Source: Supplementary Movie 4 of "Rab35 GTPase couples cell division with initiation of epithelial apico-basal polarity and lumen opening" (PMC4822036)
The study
The authors use cultured kidney epithelial cells (MDCK) to ask what the small GTPase Rab35 does in the traffic of the transmembrane protein Podocalyxin (PODXL), and in epithelial polarity.

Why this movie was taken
Rab35 was artificially placed on mitochondria by fusing it to the mitochondrial targeting sequence of Listeria ActA. Live cells in flat (2D) culture were co-transfected with GFP-PODXL wild type and one of two mCherry-tagged fusions. Top row: Rab35 Q67L-Mito (GTP-locked, active form). Bottom row: Rab35 S22N-Mito (GDP-bound, inactive form). In each row: left, merge (mCherry-Rab35-Mito red, GFP-PODXL green); middle, mCherry alone in grey; right, GFP-PODXL alone in grey. The mCherry signal marks the surface of mitochondria. Wide-field 100x imaging, deconvolved. Images were acquired every second for 1 min; the printed clock (min:sec) runs from 00:00 to 01:00, and this file has 31 frames, so about 2 s per frame. Scale bar 5 µm.

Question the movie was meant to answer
Where is GFP-PODXL relative to mitochondria, and how does it move over time, in cells with each form of Rab35?

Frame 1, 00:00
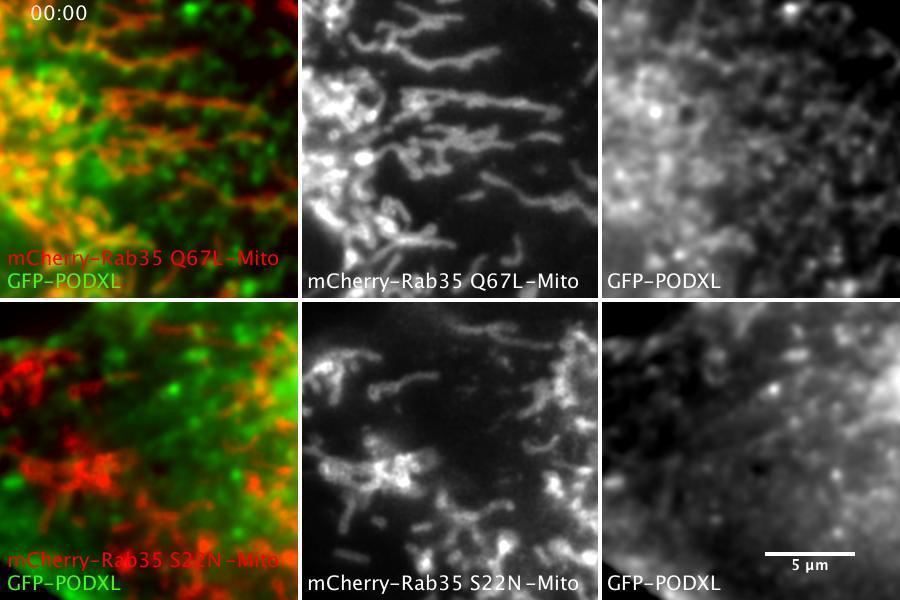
PODXL is a sialomucin that spans the membrane and, in polarised kidney epithelium, ends up at the apical surface. It gets there in vesicles that shuttle between endosomes and the plasma membrane. Rab35 is a switch on those membranes: bound to GTP it recruits partners, bound to GDP it largely does not. Moving Rab35 to the mitochondrial outer surface, which PODXL carriers do not normally use as a destination, asks whether active Rab35 alone can capture them. The GDP-locked form controls for simply coating mitochondria with a Rab.

Both fusions are on target, outlining tubular mitochondria that are crowded on one side of the Q67L field and extend as long tubules into thinner cytoplasm, and that form clusters and short tubules with S22N. In the Q67L cell, PODXL lies in many small, crowded puncta, with strong overlap at the dense mitochondria and patchy signal along some tubules. In the S22N cell, PODXL forms separate puncta over a smoother haze, probably surface membrane, and one large mitochondrial cluster carries little of it. This favours capture by active Rab35, but the overlapping regions are also thick and wide-field light adds signal from different depths. Shared movement will be the better test.

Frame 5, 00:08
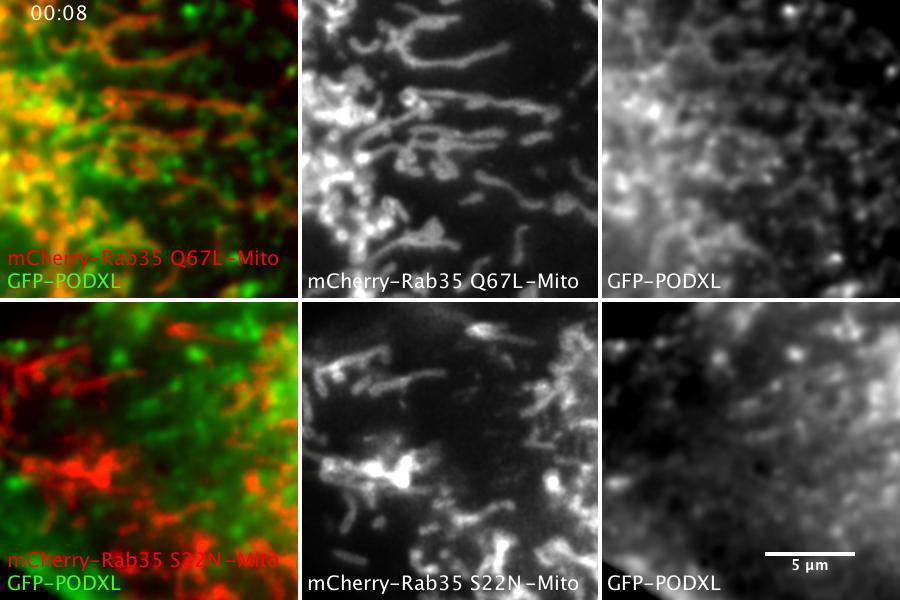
In the Q67L cell, PODXL keeps to the shape of mitochondria while they bend, as it already did at 0 s. Along the upper curved tubule, PODXL is about 1.7 times as bright as in the cytoplasm beside it at both 0 and 8 s, although the tubule has bowed into a U. PODXL also forms a beaded outline around the central loops and stays over the lower branched mitochondrion. Such matching in thin cytoplasm is harder to blame on cell thickness and supports capture by active Rab35, probably by tethering PODXL vesicles to the mitochondrial surface. Many puncta between tubules still rearrange within 2 s, so capture looks incomplete. The lone bent tubule parts from the rounded mitochondrial body beyond it by about 6 s, by fission or by thinning to a faint bridge.

In the S22N cell, the two patterns change separately. A slender, branched mitochondrion near the upper margin gathers into a blunt, bright head with a thin tail by 8 s, and the large cluster looks more compact, though focus or overlap could contribute. PODXL builds up on neither. From the first frame, short PODXL streaks lie in oblique, roughly parallel rows where there are no mitochondria, perhaps elongated carriers or surface folds. Mitochondrial movement alone therefore does not gather PODXL.

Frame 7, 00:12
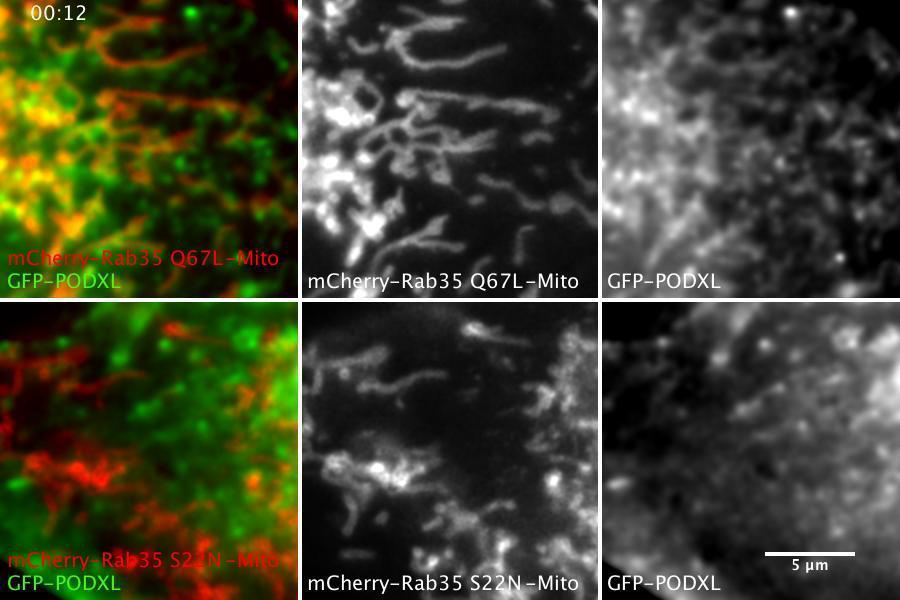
In the Q67L cell, PODXL now changes shape together with a mitochondrion, the shared movement we were waiting for. Between 10 and 12 s, the lower branched mitochondrion is drawn out into a slender fork, probably by motors pulling along microtubules, and PODXL forms matching oblique streaks there. This fits carriers tethered to the outer membrane by active Rab35. Coupling is still partial: as the central parallel tubules open into a mesh, PODXL does not trace every strand, and it also occupies the space inside a mitochondrial ring beside the dense cluster. Those carriers may be uncaptured, or lie above or below the ring.

In the S22N cell, the large mitochondrial cluster looks looser and dimmer, so its earlier compaction did not last; other mitochondria fade too, so focus may contribute. PODXL still does not gather there. A large, partly ring-like PODXL structure stands out near the upper margin, perhaps an enlarged endosome or a surface fold, while short streaks persist away from mitochondria.

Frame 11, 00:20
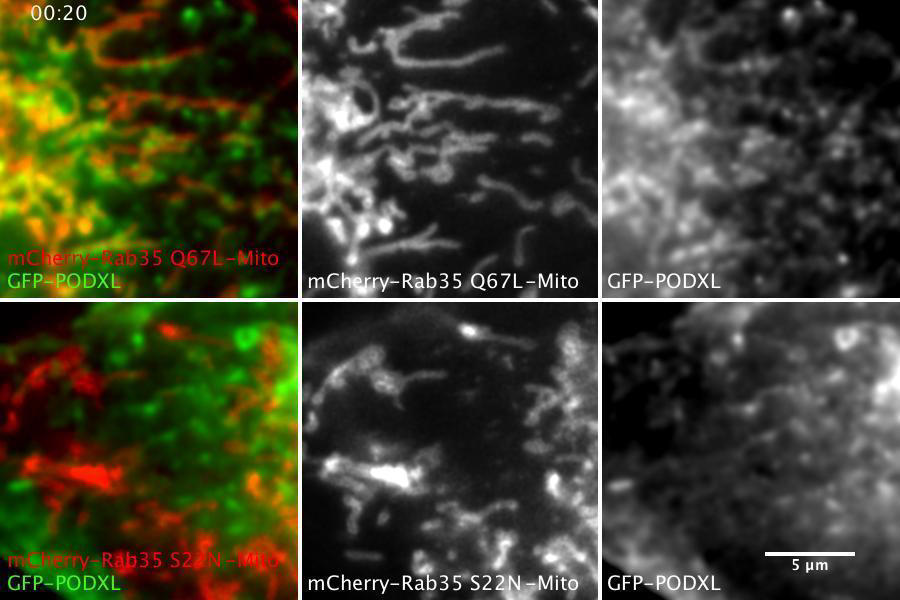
In the Q67L cell, PODXL keeps to the mitochondria as they are rebuilt, so its association outlasts single shape changes. The lower part of the dense mass opens into a loop by 16 s, then into thin strands and bright rounded bodies by 20 s. PODXL shows a matching open mesh there, though the rounded bodies carry proportionally more Rab35 fusion. From about 14 s, PODXL also draws an arc along the outer wall of the mitochondrial ring beside the dense mass. As the lower fork narrows, PODXL streaks stay along it, and a beaded line persists on the upper curved tubule. This fits tethered carriers being dragged along, while puncta between tubules still reshuffle, probably as an uncaptured pool.

In the S22N cell, the large cluster draws together again into a bright wedge and a mitochondrion near the edge bends into an arch with looped, clumped ends, yet PODXL gathers on neither. A PODXL punctum beneath the blunt-headed mitochondrion near the upper margin at 12 s slips about 1 µm away by 16 s, so closeness alone does not hold it. The ring-like PODXL structure stays in place and is now a clear ring, about 1 µm across, with no matching mitochondrial ring. A large endosome or macropinosome now seems likelier than a surface fold.

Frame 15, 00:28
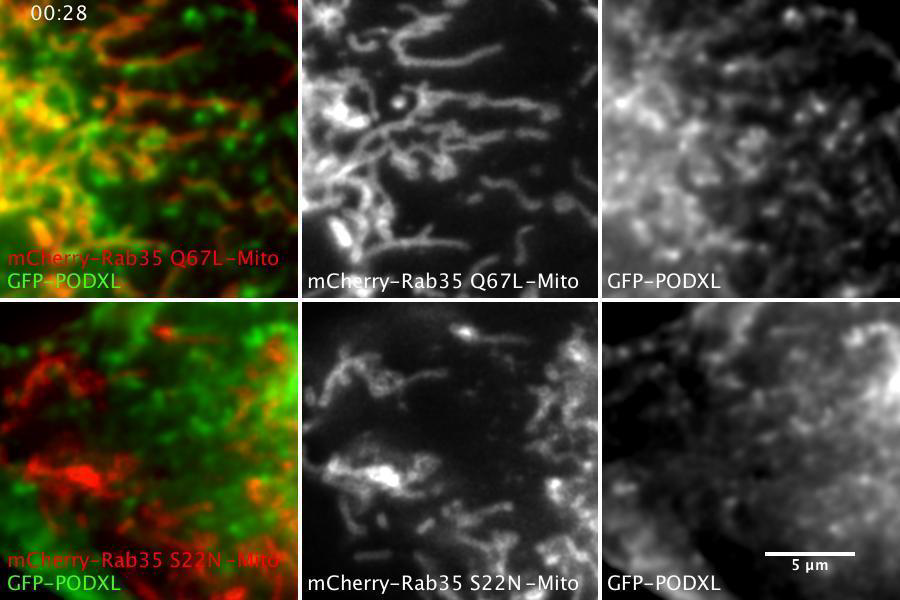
In the Q67L cell, PODXL on a lone mitochondrion becomes readable. By 26 to 28 s, PODXL forms a wavy line along the isolated, bent tubule in thin cytoplasm, where chance overlap is less likely. Signal on the tubule has hardly changed since the start, but PODXL in the cytoplasm beside it has thinned to about half the tubule's level. The clearer line therefore reflects a bound pool left behind as free carriers leave, more than new arrivals. This fits active Rab35 holding carriers along the outer membrane. Coverage is still uneven: PODXL beads the central tubules, while a bright, rounded PODXL structure beside their loops matches them only in part.

The rounded bodies at the base of the dense mass form a ring by 24 s, then an open mesh with one thick rod by 28 s. They are therefore probably coiled or end-on parts of connected tubules.

In the S22N cell, the PODXL ring breaks up into lobes by 22 s and leaves puncta and an arc by 28 s, so the endosome has deformed, split or tilted out of focus. The large mitochondrial cluster frays into loops, without PODXL outlining it. Faint PODXL streaks cross or overlap parts of the arched mitochondrion between 24 and 28 s, but they change shape every frame and do not trace it, so this is passing overlap rather than capture.

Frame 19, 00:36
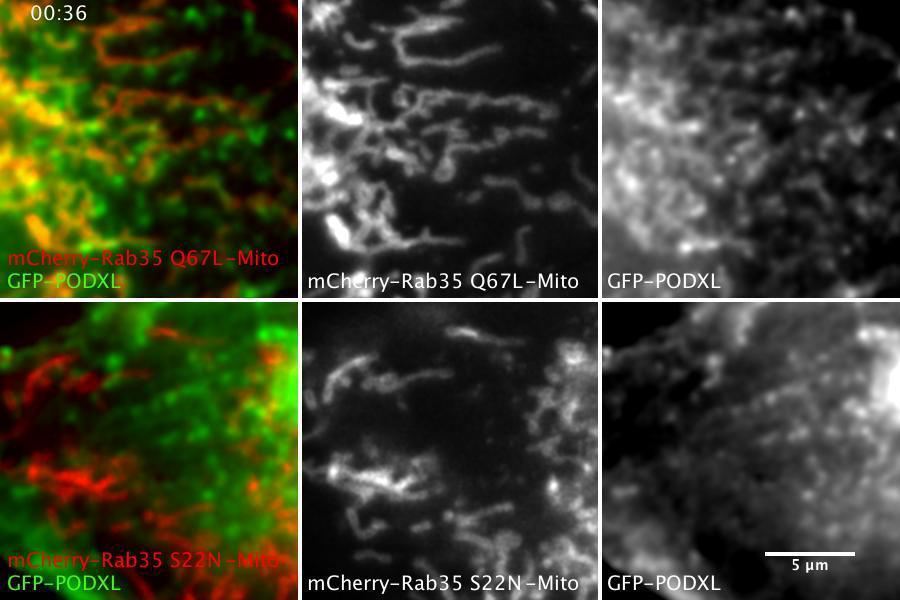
In the Q67L cell, active Rab35 keeps PODXL on the lone bent tubule for the full 8 s, so this is lasting attachment rather than a passing vesicle. PODXL also builds up at the base of the lower tubule: a punctum present at 28 s is far brighter by 32 s, and by 36 s a short streak lies along the tubule as it joins, or comes to overlap, the mesh beside it. Captured carriers have probably clustered or spread along the outer membrane. The thick rod carries a PODXL rod of the same shape at 32 to 34 s. The lower central tubules meanwhile give way to a mesh and a stalked ring, which PODXL follows only in patches.

In the S22N cell, the parallel PODXL rows become more distinct and beaded from 32 s, in cytoplasm almost free of mitochondria. They probably lie along cytoskeletal tracks or surface folds, neither of which is labelled. A second PODXL ring stands out near the arch at 32 s and collapses by 34 to 36 s. A short PODXL bar overlaps the strand beside the arch at 30 s but has lost that shape by 32 s, unlike the lasting line in the Q67L cell. The large cluster opens into thin strands and a gap appears beside the arch, from fission or tilt. PODXL brightens near the crowded mitochondria opposite but does not trace them, so thick or ruffled membrane is likelier than capture.

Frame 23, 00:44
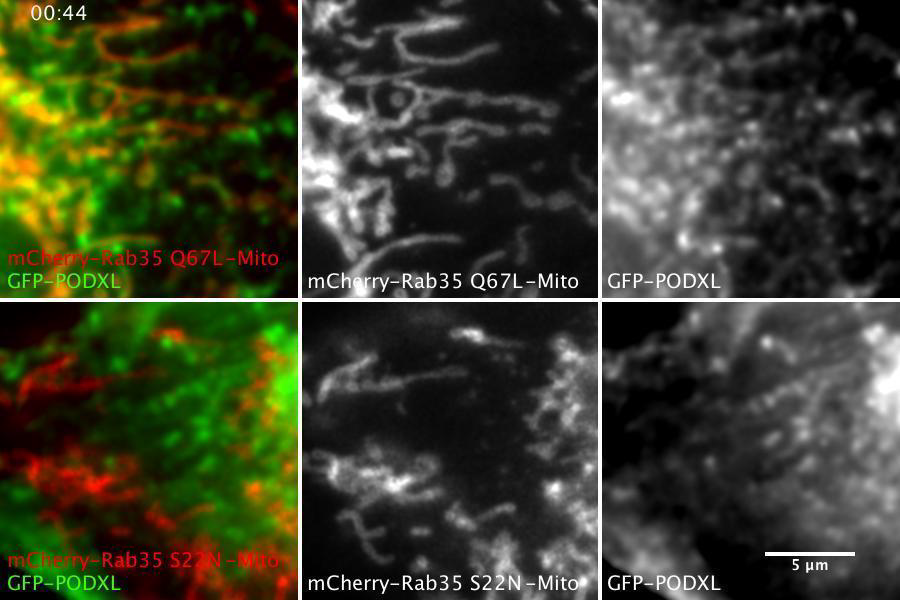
In the Q67L cell, active Rab35 keeps PODXL on mitochondria while they rearrange. At the base of the dense mass, the mesh resolves into upright hairpin-like tubules by 38 s, and PODXL traces parts of them. The lower tubule draws in the last stub of its side branch by 42 s and becomes a single shallow arc by 44 s; PODXL lies along it, with its bright clump still near the base, at the foot of a hairpin. The lone bent tubule and the stalked ring also keep PODXL, whereas the long central tubules carry only beads. Carriers are therefore probably held firmly but distributed unevenly. A rounded mitochondrial body, about 0.9 µm across, comes to lie free inside a larger loop, perhaps an end-on tubule or a detached fragment.

In the S22N cell, a PODXL punctum is against the upper mitochondrion by 40 s and bright by 42 to 44 s, about 0.3 µm from its edge. PODXL does not spread along that mitochondrion, so a visiting vesicle is likelier than capture by the whole surface. The gap beside the arch closes as its tubule lengthens, making tilt or brief separation likelier than lasting fission. PODXL rows persist away from mitochondria.

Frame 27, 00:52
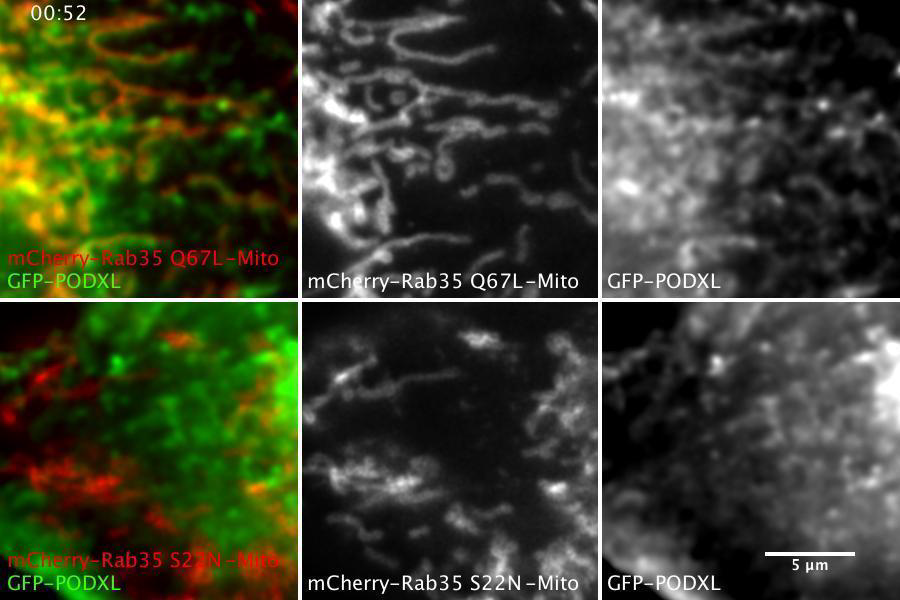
In the Q67L cell, active Rab35 still holds PODXL on mitochondria while the captured pool redistributes. The lower tubule keeps its shallow arc and extends its free tip by about 0.5 µm, and PODXL stays along it. The bright clump at its base stretches into a streak by 46 to 48 s, then dims and bends into a hook by 52 s, beside a looped mitochondrion that has emerged beneath the base. The match to that loop is only rough, so the clump has probably spread along the membrane or partly dispersed. PODXL also persists on the lone bent tubule. Within the dense mass, the hairpins curl into an open loop around bright bodies, but PODXL there is too crowded to match strand by strand.

In the S22N cell, the PODXL punctum beside the upper mitochondrion stays within about 0.4 µm of it but dims after 48 s, still without spreading. It has lingered for over 10 s, so a loosely confined vesicle fits better than one merely passing, and it still does not form an outline. The parallel PODXL rows loosen into a mesh by 52 s; focus may contribute. Near the margin, two touching mitochondrial tubules separate with a small rounded body between them, by fission or sliding apart, while PODXL brightens nearby without outlining either.

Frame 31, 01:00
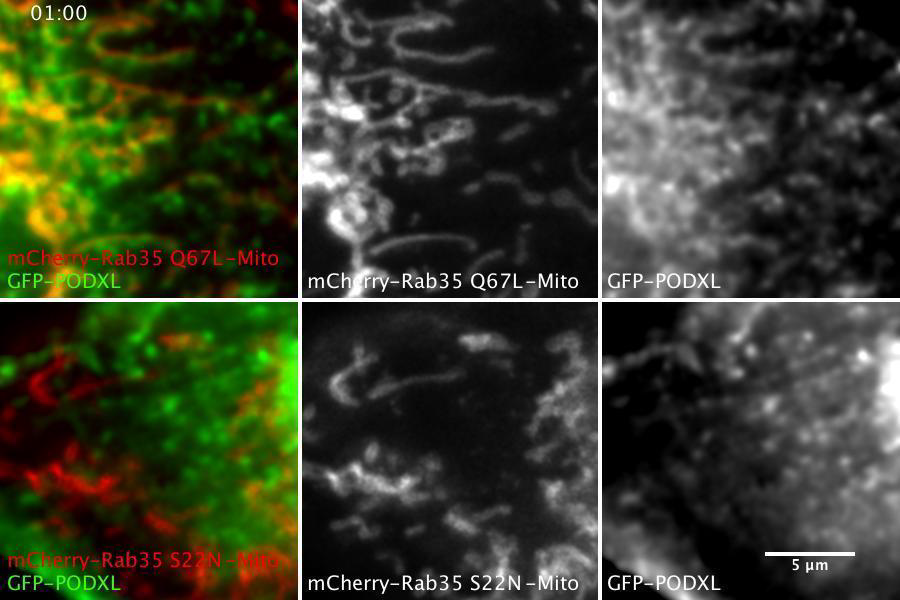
In the Q67L cell, active Rab35 holds PODXL on mitochondria to the end of the minute, through further remodelling. The open loop at the base of the dense mass tightens into a stalked ring by 58 to 60 s, and PODXL forms a partly matching mesh there. PODXL also stays along the lower tubule as its free tip bends over by 56 to 58 s, and on the bend of the lone tubule. A central tubule draws back and folds beside the stalked ring, while the short rod beyond its tip, a separate mitochondrion since 0 s, swings round and moves about 0.8 µm toward it. PODXL that overlapped the rod at 50 to 52 s does not follow, leaving it dimmer than its surroundings. Active Rab35 therefore does not hold PODXL equally on every mitochondrion, and some overlap is only chance.

In the S22N cell, the formerly arched mitochondrion bends from an oblique rod into a hook by 58 s, without a matching PODXL hook. The PODXL punctum leaves the upper mitochondrion, about 0.8 µm from its edge by 60 s, so it was not held. Faint parallel PODXL rows return from 56 s, consistent with lasting tracks or folds. Across these two cells, lasting PODXL capture accompanies active Rab35, while its molecular linker remains unseen.

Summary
PODXL travels in membrane carriers between endosomes and the cell surface, and Rab35 recruits partners mainly when GTP-bound. Here Rab35 sits on mitochondria, so any carrier it holds should take on mitochondrial shape and movement.

In the Q67L cell, PODXL overlaps the dense mitochondria and lines the upper curved tubule from 00:00, and stays there as that tubule bends into a U. Between 00:10 and 00:12, a lower mitochondrion draws out into a fork and PODXL forms matching streaks. PODXL along the lone bent tubule becomes clear by 00:26–00:28, mainly because free PODXL beside it thins out, and largely stays to 01:00. It also stays on the lower tubule as its side branch disappears by 00:42 and its tip extends and bends over by 00:58. Many puncta between tubules keep reshuffling, so capture is partial.

In the S22N cell, mitochondria also remodel: the large cluster compacts and frays, and a mitochondrion near the edge arches, then bends into a hook by 00:58. PODXL stays in separate puncta, transient rings and parallel rows, without lasting mitochondrial outlines.

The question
With active Rab35, part of the PODXL pool lies along mitochondria and moves with them; with inactive Rab35, PODXL moves largely independently. Fine-scale correlation between the two signals is 0.40–0.50 throughout in the Q67L cell, 0.30–0.42 even in its thinner half, and near zero in the S22N cell. In the Q67L cell it falls to about 0.25–0.30 when PODXL is compared with mitochondria 16 s earlier or later, as expected if PODXL keeps up with their changing shapes. The movie answers clearly for localisation in these two cells, but only partly for mechanism and generality. The best evidence is the upper curved tubule throughout, the fork at 00:12 and the lone tubule from 00:28, against the S22N cluster and arched mitochondrion. The dense regions are weak evidence, because wide-field light mixes depths. One cell per condition, with unmatched thickness and expression, cannot show how often capture occurs, or whether Rab35 binds PODXL directly or through a partner. In tumour cells, Rab35 and PODXL co-immunoprecipitate, and mutating Val496 and Tyr500 of PODXL reduces this (PMC6265295), so repeating this assay with that mutant would test the link.

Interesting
First, active Rab35 holds PODXL unevenly: the lone tubule keeps a PODXL line, while a short, separate rod moves away at 00:56 from PODXL that had overlapped it. Carrier supply may be limiting, or Rab35 partners may be unevenly distributed. I am moderately sure of the unevenness, though focus contributes. Confocal PODXL-to-Rab35 ratios per mitochondrion, across expression levels, would test it.

Second, captured PODXL looks almost continuous on some tubules, and the clump at the base of the lower tubule stretches, bends and fades between 00:44 and 00:58. Carriers may be packed closely, flattened or sliding along the outer membrane, or may partly detach. I am unsure, because single vesicles are unresolved. Correlative electron microscopy would show carrier shape, and photobleaching a loaded tubule would measure exchange.

Third, in the S22N cell, PODXL streaks lie in parallel rows from 00:00, are clearest around 00:32–00:44, loosen into a mesh by 00:52 and return faintly from 00:56. They could mark cytoskeletal tracks or surface folds. I am fairly sure of the alignment, not its cause. Actin and microtubule labels, TIRF imaging and depolymerising drugs would separate these.

